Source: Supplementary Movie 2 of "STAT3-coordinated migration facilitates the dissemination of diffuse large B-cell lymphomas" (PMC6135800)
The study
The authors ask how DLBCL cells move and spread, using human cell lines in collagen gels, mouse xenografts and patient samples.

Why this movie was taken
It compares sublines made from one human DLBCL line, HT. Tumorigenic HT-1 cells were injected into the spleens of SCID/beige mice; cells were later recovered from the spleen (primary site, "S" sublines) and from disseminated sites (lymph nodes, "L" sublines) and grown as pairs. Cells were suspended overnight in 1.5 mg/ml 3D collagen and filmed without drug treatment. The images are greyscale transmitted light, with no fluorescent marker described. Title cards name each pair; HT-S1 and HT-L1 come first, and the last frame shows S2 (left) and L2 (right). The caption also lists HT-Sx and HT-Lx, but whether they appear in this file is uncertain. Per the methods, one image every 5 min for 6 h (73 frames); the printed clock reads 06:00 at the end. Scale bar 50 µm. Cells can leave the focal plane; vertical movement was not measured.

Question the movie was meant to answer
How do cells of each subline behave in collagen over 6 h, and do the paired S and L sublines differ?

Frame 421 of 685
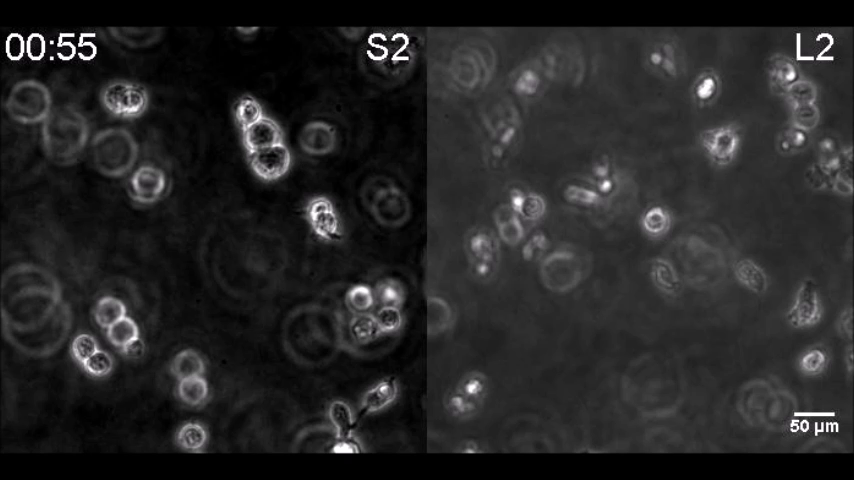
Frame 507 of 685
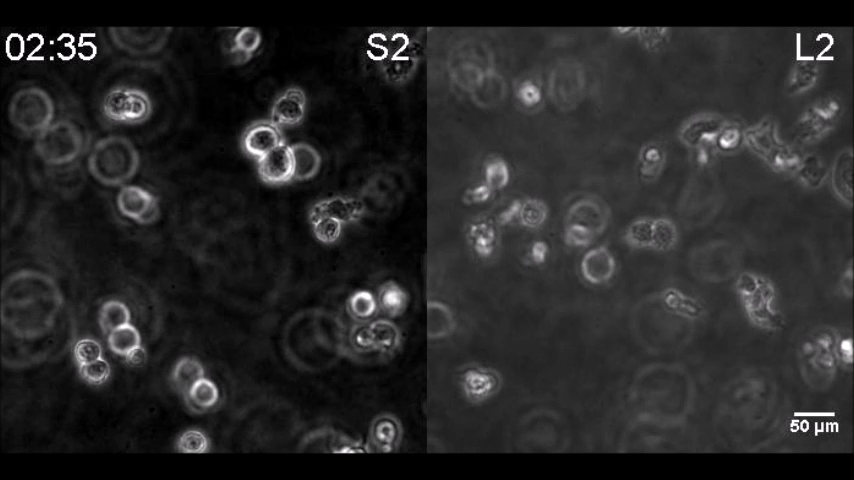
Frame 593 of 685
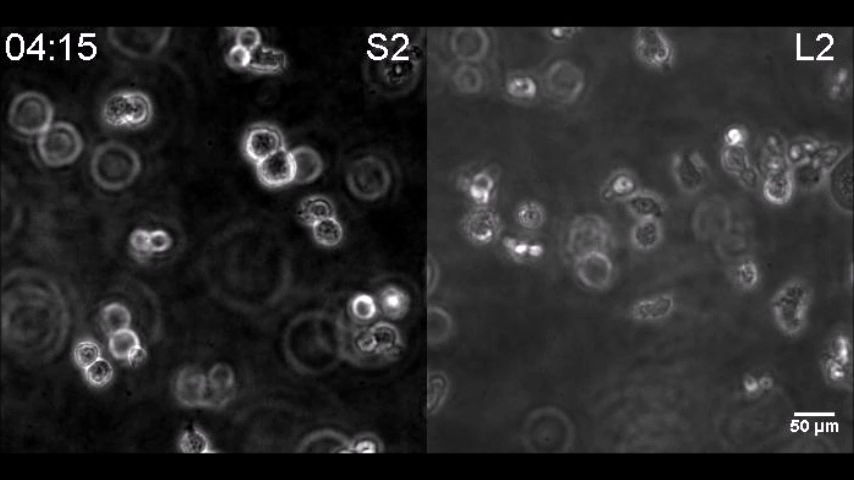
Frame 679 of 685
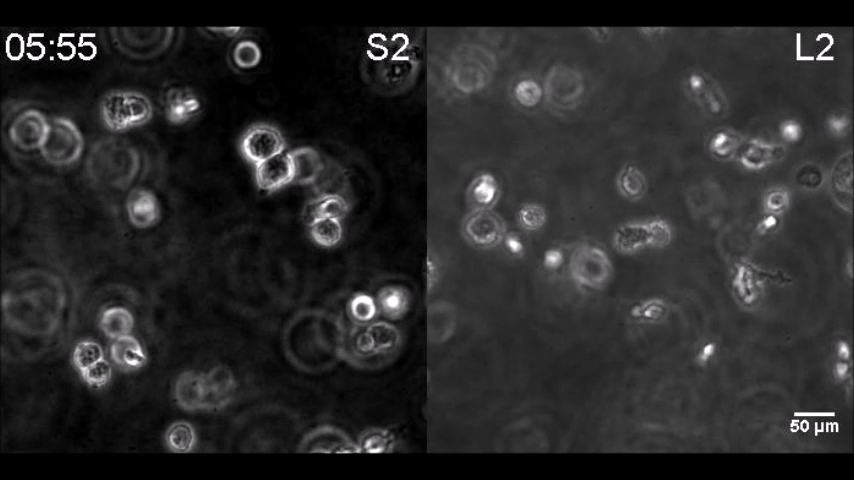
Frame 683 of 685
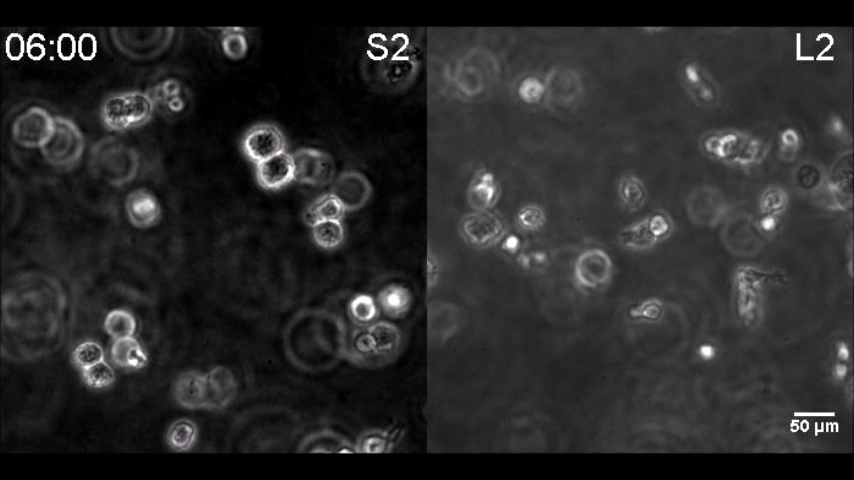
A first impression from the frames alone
One S2 cell appears to travel from group to group, well beyond where the notes stop following it. Seen: the cap is clear of its chain by about 02:55 and reaches round cells at the top edge by 04:15. A body then lies further left at 04:30 and 04:50. A bright two-lobed body appears below that at 05:15, and by 06:00 a body sits against the granular doublet. If these are one cell, it makes a net move of roughly 150 µm by the printed bar while most S2 neighbours stay put, and it stops at three cell groups in turn. Inference: S2 may mix a few competent migrants with many cells held at contacts, so a median speed would hide a motile minority. Identity across the top edge is uncertain.

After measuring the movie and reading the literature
One lymphoma cell leaves its group and roams
In one field of a slow-moving lymphoma subline, 1 of 24 followed cells or rings sat on its neighbours for almost two hours, then left, crawled about 150 µm and passed over a second cell pair, while most others stayed put.

What could not be shown comes first. Whether S2 holds two classes of cell needs every cell tracked in several raw fields; that cannot be done here, and the substitutes found no second peak. Whether contact holds cells back was not tested.

What is seen is one journey by one cell. S2 is the slow, spleen-derived member of its pair. I recovered all 73 five-minute images and followed the ragged cell through each. It caps two smooth, round cells until 01:45 while its outline keeps changing, lets go, touches again at 02:25-02:35, and leaves. Near the top edge it meets two round cells: a granular body enters on the right of the lower one, overlaps it for two images, and emerges on the left, with the same number of bodies in and out. From 04:50 to 05:15 it moves down in one continuous sequence.

The field drifts about 25 µm. Corrected for that, the cell moves 149 µm net from 02:35 to 06:00. By thirty-minute steps, which suppress reading error, it averages 1.20 µm/min; 20 of 23 neighbours give 0.04-0.26 and the others 0.41-0.72. It is the only one of 24 whose positions spread more than 100 µm, though ragged cells are easily lost by the tracker.

The reading needs narrowing. The cell does not stop at three groups: it is held at one, crosses the second, and reaches the third in the last image. Its late halt is in open gel. Its pace changes nearly fourfold within six hours, which suggests intermittent movement, but it was already livelier than most neighbours while attached. A second ragged cap kept protruding and was still with its partner at 06:00, so 1 of 2 left.

The paper plots S2 with a median near 0.4 and maxima near 0.86 and 0.7 µm/min in two experiments, so no such fast cell appears there. Methods give a reason: cells were chosen to represent the majority, over 75%, and those lost from focus or field were dropped. The worry that a summary hides movers is fair, but it follows from a stated rule. Stop-and-go movement with individual variation in collagen is established for NK cells, and hidden motile fractions for cancer cells. What remains new is one clear example in a primary-site lymphoma subline.

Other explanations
1. Identity swap at 04:20-04:25: about 7%. For: contours merge at the crop edge. Against: body count conserved, granular texture on both sides, compatible steps.
2. Field drift: excluded as the source; about 25 µm, mostly early, shared, and removed.
3. A persistently more active or heritable fast subclone: about 30%. For: 0.47 µm/min while attached is above 20 of 23 neighbours. Against: nearly fourfold change of pace within the same cell.
4. Cell dying at the end (bright compact body, then two small rings at 06:00): about 20%, affects only the last 45 min. Against: another moving S2 cell, left of centre, also flashes bright and reverts.
5. A different contaminating cell type: under 3%; no evidence either way.

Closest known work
Nearest: PMC6650390 (opened). NK cells in 3D collagen: about 18% almost always arrested, about 20% always motile, most alternating; stop-and-go called 'a hallmark of lymphocyte migration'. Same: individual variation and alternation in collagen. Differs: normal NK cells, 3D tracking, 411 cells. What is left as new: one example in a primary-site DLBCL subline.

PMC6135800 (source, opened): S2 slow in population plots; no single-cell journey.
PMC9170068 (opened): highly and lowly motile cells within one population in collagen, masked by averages. Differs: metabolism in other cancer cells.
PMC6827161 (opened): lymphoma lines tracked in collagen; Hodgkin and ALCL, group means.
PMC12626929 (opened): DLBCL motility, 2D on fibronectin.
PMC11466647 (not opened, abstract): bimodal plasma-cell motility in mouse marrow.

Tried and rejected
Automatic blob linking kept mostly static cells and broke motile tracks; not used. Template tracking holds round cells but loses ragged ones; neighbour speeds are a guide. The 1-h score sees differences (share staying: S1 0.55, L1 0.35, S2 0.71, L2 0.41, DB 0.97) and gives the target mostly 0.55 or less, but it also gave 0.62-0.79 at some early times and shape change in place lowers it; no second peak in S2. It scores SU-DHL-5 (0.66) and HT (0.60) as fairly static although Fig. 1e plots them as fast, so it ranks the paired sublines and DB but not all lines. Movies 3-5 not opened: treated or knockdown SU-DHL-5 and OCI-Ly3, not HT sublines.

